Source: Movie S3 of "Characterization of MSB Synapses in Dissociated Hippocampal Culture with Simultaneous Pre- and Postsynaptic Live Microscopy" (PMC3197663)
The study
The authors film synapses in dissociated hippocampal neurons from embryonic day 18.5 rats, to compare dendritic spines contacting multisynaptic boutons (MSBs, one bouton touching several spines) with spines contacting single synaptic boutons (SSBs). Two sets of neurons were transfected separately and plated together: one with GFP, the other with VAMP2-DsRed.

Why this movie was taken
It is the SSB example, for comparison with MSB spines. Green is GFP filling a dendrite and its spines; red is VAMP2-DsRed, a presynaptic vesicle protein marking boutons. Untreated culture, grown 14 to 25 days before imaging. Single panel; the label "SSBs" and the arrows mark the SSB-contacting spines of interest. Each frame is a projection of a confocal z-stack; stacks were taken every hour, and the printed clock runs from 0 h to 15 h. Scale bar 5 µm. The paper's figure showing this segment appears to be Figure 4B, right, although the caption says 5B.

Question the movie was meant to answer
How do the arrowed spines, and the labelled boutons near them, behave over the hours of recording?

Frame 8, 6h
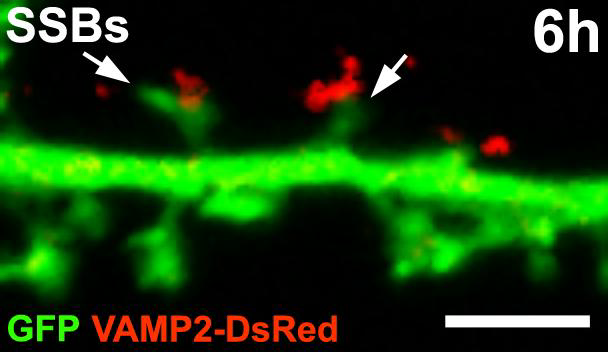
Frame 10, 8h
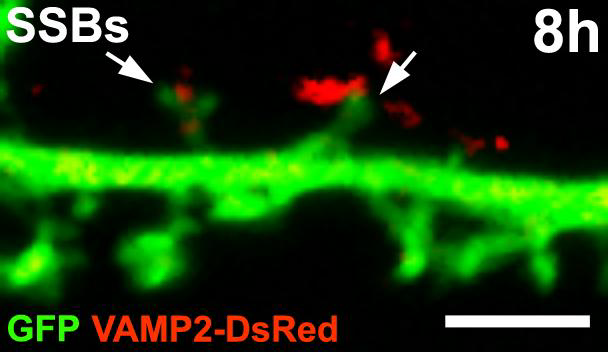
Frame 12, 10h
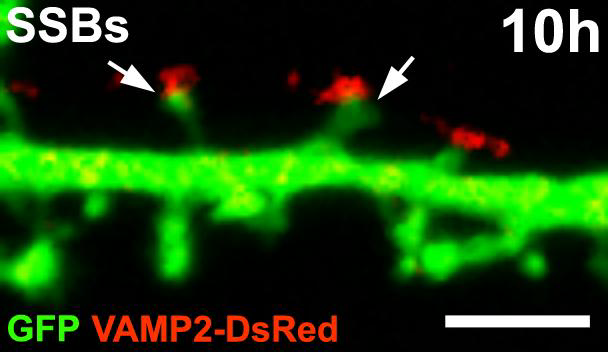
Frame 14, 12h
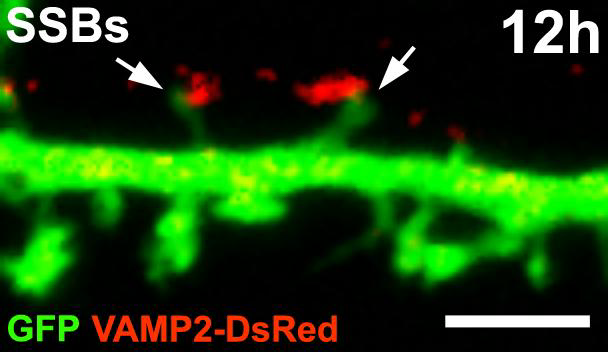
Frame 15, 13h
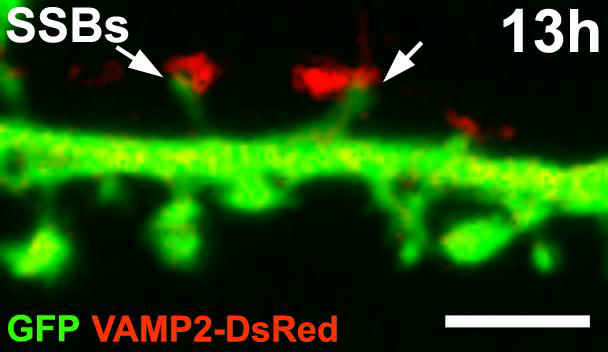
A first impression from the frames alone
Scattered VAMP2 packets suggest a second, otherwise invisible axon crossing the dendrite. Seen in frames: a faint VAMP2 spot lies far on the opposite side at 5h. A bright cluster sits well outside the right bouton at 7h and 8h, then disappears. At 9h, puncta appear nearly in line below that place: a faint one near the shaft, one at the far shaft edge and one beside an opposite-side spine. Faint spots return to the outer position at 12h and 14h, and a strand rises from the right bouton in the same general direction at 13h. Established: axon stretches between boutons often carry too little vesicle protein to see, while mobile vesicle packets reveal their path. Inference: a second labelled axon, or a branch of the first, crosses close to the right synapse, and the 7–8h packet may have moved along it to the 9h positions. The notes treated these as unrelated outliers. If real, the right pool may combine cargo from two axon paths.

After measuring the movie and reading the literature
Stray vesicle spots may hint at crossing axon
In one film, small packets of a nerve-ending protein come and go away from the main row of contacts, and a few lie roughly in line across a dendrite, but there are too few of them to show that a faintly labelled nerve fibre crosses there, or whether it would be a separate fibre or a branch of the visible one.

VAMP2-DsRed marks synaptic vesicles, so an axon appears as a row of boutons with dark stretches between. Here the row runs above the dendrite. The first reader noticed puncta off that row, near the right arrowed spine, and proposed a second axon crossing the dendrite.

The decisive tests, an axon fill, z positions and minute-scale imaging, are not available in hourly projections. The strictest test that could be run gave little support: a line fitted to the three 9h spots alone passes within 10 px of only 1 of 14 off-row sites from other hours (p = 0.40), 2 of 14 at 15 px (p = 0.17) and 4 of 14 at 20 px (p = 0.015). With the angle left free, alignment is not significant (p = 0.08-0.93). That scan has little power at this sample size: on S2's off-row puncta it gave p = 0.04 and 0.74.

The spots themselves are real. A bright packet without green lies about 1.5 µm above the row at 7h and 8h and is gone at 9h; weaker spots occupy the same place at 12h and 14h, so the site is used in 4 of 16 hours. At 9h three spots lie below it, in the gap, at the far shaft edge and beside opposite-side spines; at 5h one lies far on the opposite side. Excess red fills 365 px of that spine cluster at 9h, with smaller patches at 2h and 4h, and none in the three control spine groups in those hours. Five of 12-16 distinct sites share one perpendicular 20-px strip (p = 0.006 or below), but these spots suggested the direction.

A faint crossing path is therefore the leading reading, at about 40%, not an established one. Nothing separates a second axon from a branch. The right bouton's upper lobe vanished as the 7h packet appeared nearby (50,985 to 2,123), which suits a branch leaving this bouton; but this is one event, and the lobe also swelled at other hours without such a packet. Only about 31% of the 8h packet's signal is found on the opposite side at 9h, so that movement is untested. The 13h strand lies about 1 µm off the line, in hours when red detection or display changed. No result shows cargo from two axons mixing.

S2 looks similar by eye. The source paper's passages and live-imaging figures do not address axon paths. Mobile packets that reuse sites, split from boutons and pass branch points are known. At most this is a weak new case of that behaviour.

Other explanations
1. Branch or protrusion of the row axon rising from the right bouton, no crossing (30%). For: spots or a strand above the bouton at 1, 3, 5, 6, 13 and 15h; lobe 50,985 at 6h falls to 2,123 at 7h as the packet (96,140) appears about 40 px away. This is 1 event. Against: the lobe itself went from 213 (4h) to 29,299 (5h) and rose again at 14h (23,495) without a comparable packet before or after it; does not explain the opposite-side spots at 5h and 9h.

2. Separate puncta on several unlabelled-path axons, roughly aligned by chance (25%). For: any-angle p = 0.08-0.93; held-out 1 of 14 at 10 px; stray spots elsewhere such as 12h (577,72) and 6h (413,64). Against: outer site reused in 4 hours; opposite cluster marked repeatedly.

3. Bleed-through, shaft speckle or noise (about 5% as the whole explanation). Rejected for the low-green spots; not fully excluded for the 9h shaft-edge spot (G125-137). It does explain most red in shaft and spines, especially 13-15h.

4. One packet moving during a 3-10 min stack and recorded several times at 9h. A variant of the crossing path; not tested.

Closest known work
Nearest, PMC3512030 (Fu et al. 2012; opened, passages): synaptophysin-GFP moves as discrete packets, appears and disappears repeatedly at the same sites, and boutons split. Same: intermittent reuse of a site and possible splitting. Differs: GABAergic axons in slices, with an axon fill, minutes not hours.

PMC2908741 (Staras et al. 2010; opened, passages): hippocampal vesicles leave boutons as mobile packets, reach remote boutons and can pass branch points.

PMC3103415 (2011; opened, passages): vesicle transport packets pause repeatedly at given axonal sites.

PMC11234195 (abstract opening only): vesicle turning at a branch point in C. elegans.

Left as new: only the suggestion that a hidden labelled path crosses this particular dendrite beside a bouton scored as single, which is not established. Searches were limited.

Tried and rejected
First collinearity test let in label text; the second was dominated by shaft speckle (15 of 35 spots along the shaft). Redone with text masked and stricter green subtraction, then checked with a held-out line and S2 as a positive control.

The 15h vertical red strand at x about 417 looked like a crossing fibre, but on the opposite side it follows bright green neck (R22-43, G94-233), so it is probably mostly bleed-through.

The 13h strand as part of the line: rejected (x=358).

Finding S3 inside S1 by template matching failed.

